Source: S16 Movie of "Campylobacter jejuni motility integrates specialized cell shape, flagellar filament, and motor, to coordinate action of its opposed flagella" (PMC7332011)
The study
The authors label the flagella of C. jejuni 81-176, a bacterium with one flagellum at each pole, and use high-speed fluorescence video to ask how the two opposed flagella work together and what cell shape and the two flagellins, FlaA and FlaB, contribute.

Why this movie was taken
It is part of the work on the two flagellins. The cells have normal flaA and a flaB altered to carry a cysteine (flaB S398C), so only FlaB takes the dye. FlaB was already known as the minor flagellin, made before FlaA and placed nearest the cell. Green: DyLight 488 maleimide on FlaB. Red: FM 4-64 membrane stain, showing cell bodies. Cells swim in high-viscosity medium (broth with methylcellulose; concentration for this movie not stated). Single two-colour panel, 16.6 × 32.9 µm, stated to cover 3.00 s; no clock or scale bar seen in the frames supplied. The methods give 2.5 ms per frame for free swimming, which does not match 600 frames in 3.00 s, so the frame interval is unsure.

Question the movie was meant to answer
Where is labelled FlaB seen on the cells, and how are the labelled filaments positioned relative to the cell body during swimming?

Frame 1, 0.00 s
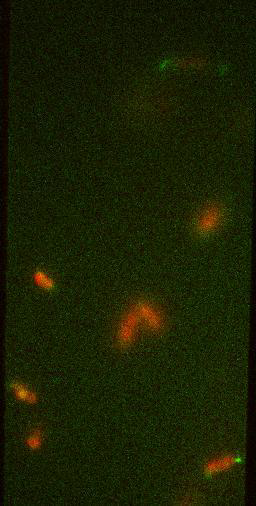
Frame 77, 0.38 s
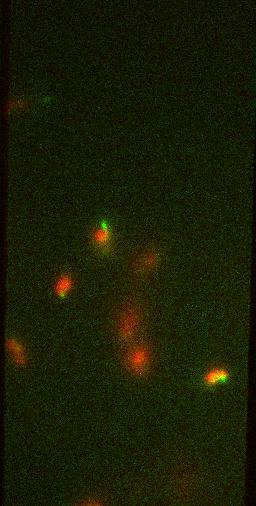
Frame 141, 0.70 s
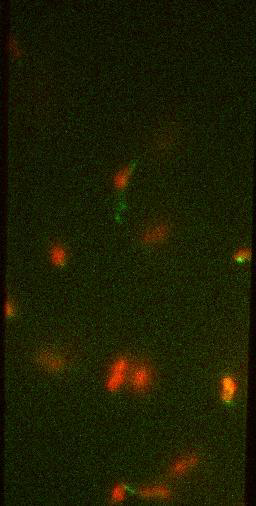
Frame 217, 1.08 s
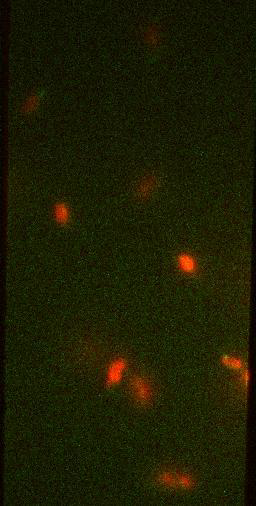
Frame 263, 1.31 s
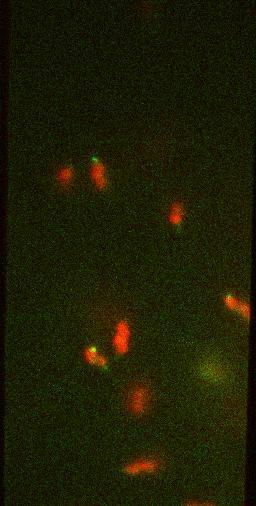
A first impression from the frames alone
FlaB length looks like a cell-level property: long at both poles of a few cells, compact in most. Frames: most cells followed in focus show FlaB of about 1 µm or less, while a few repeatedly show waves near 2 µm. In the runner both poles are long together (1.97 and 2.06 s), and the starting cell has extended FlaB at both poles. The cell that unwraps at 0.5 s is a partial exception, with a rear wave of nearly 2 µm and about 0.6 µm in front. Established: FlaB is made before FlaA, and cells lacking FlaA make short filaments of FlaB. Inference: long-FlaB cells may have late or low FlaA expression (gene-expression noise or phase variation), so their whole filament could be FlaB. That would explain both the long label and a front filament that does not wrap. Focus and tilt shorten some apparent lengths.

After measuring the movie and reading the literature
A few cells carry long FlaB filaments
Most of these bacteria show only a short stub of the minor flagellin FlaB, but about five cells carry longer labelled filaments, three of them clearly at both ends; the authors already report this minority, and the movie cannot show its cause.

What failed first: I could not establish two separate populations of FlaB length. The gap between compact and long cells is clear at one detection threshold and fills at a lower one. The proposed cause, low FlaA, cannot be tested because FlaA carries no dye.

Campylobacter jejuni starts each filament with FlaB and continues with FlaA, so FlaB label should appear as a short stub at each pole. It does in most cells: averaged over 35 compact tracks, green is gone by 0.75 µm from the body, even in the brighter half. A minority differ: 3 of 38 usable tracks exceed 1 µm at the two middle thresholds (5 at the lowest, 2 at the highest). With the starting cell and fast runner traced by hand, about five cells are long, and one of these may be a re-entry.

Are long cells long at both ends? In 3 of 5, both poles exceed 1 µm in the same frame: the starting cell, the runner, and, through a dim out-of-focus signal, the upper stalled cell. The unwrapping cell is uneven (1.55 and 0.94 µm); the fifth is unresolved. The pole-to-pole correlation (rho 0.44, p=0.002) vanishes among labelled compact cells (-0.03, p=0.52). A cell-level property is therefore plausible, but rests on few cells.

Low FlaA alone fits poorly. Mutants lacking sigma-28 have filaments of about 1.1 µm or none, whereas these waves reach 2-2.4 µm, within normal filament length. Extra cysteine-bearing flagellin in a pure or mixed filament fits better, whether from expression noise or recombination between the two nearly identical genes. These causes are inferred, not seen. Poor dye labelling of S398C also matters: visibly long, dim all-FlaB filaments in another movie are undercounted by the same measure.

The suggestion that long-FlaB filaments do not wrap is only partly right: 2 of 5 long cells show label lying across the body as if wrapped (frames 51-91; frames 528-552), although overlap in projection is possible.

The paper already reports mostly stubs and occasional full-length FlaB filaments, many unwrapped. Variable proximal segments are published for Shewanella. Only the small pole comparison is added, so interest is low.

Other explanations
These overlap: 1-3 are mechanisms within the main explanation.

1. Low or late FlaA (first reader), about 20%. For: FlaB precedes FlaA. Against: fliA mutants, lacking sigma-28, have filaments of about 1.1 µm or none, and fliW mutants resemble flaA mutants, with short filaments. Loss of FlaA alone should not give 2-2.4 µm; delayed FlaA might.

2. flaA/flaB recombination putting the cysteine, or flaB, behind the flaA promoter, about 15%. For: adjacent genes, 95% identical; recombination is cited in PMC5126078; it would affect both poles. Against: no sequence data, and that paper found none in its own flaA sequences.

3. Ordinary expression noise with mixed filaments, about 35%. The filled gap at low threshold favours a continuum.

4. Focus, tilt, dye, about 15% as the main cause. S398C labels poorly, the gap is threshold-dependent, and dim all-FlaB filaments are undercounted. Against: no mean tail past 0.75 µm in 35 compact tracks; long cells stay long over many frames.

5. Filament age (old versus new pole), about 5%: could explain the uneven unwrapping cell only.

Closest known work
Nearest: PMC7332011 (source, opened): same minority, same movie. Left as new: only a small pole comparison (3 of 5 cells).
PMC6299084 (opened, passages): in Shewanella putrefaciens the proximal segment spans about 8-28% of the filament, inferred to give a heterogeneous population for screw formation. Same idea; single polar flagellum.
PMC11187230 (opened, passages): C. jejuni filament length follows sigma-28/FlaA output; mutants, not natural variation.
PMC4894983 (opened, passages): fliW mutants have short filaments, probably mainly FlaB.
PMC5126078 (opened, passages): cites flaA-flaB recombination; none in its own sequences.
PMC5951861 (abstract only): correlated growth of flagella on one E. coli cell.

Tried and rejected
- Two discrete classes: my earlier reading, withdrawn because the gap fills at threshold 11.
- Raw correlation on 39 tracks (r=0.49): track 18 is contaminated by the runner, so dropped.
- Graded correlation in compact cells: rho 0.30, p=0.027 with label-free cells; gone without them.
- Brightness along filaments to separate pure from mixed FlaB: blur and focus dominate; inconclusive.
- Start cell: segmentation failed or label was lost after frame 25.
- Both poles of the fifth cell: track too short and pole labels swap, so no firm result.
- Searches for recombination papers found none directly.

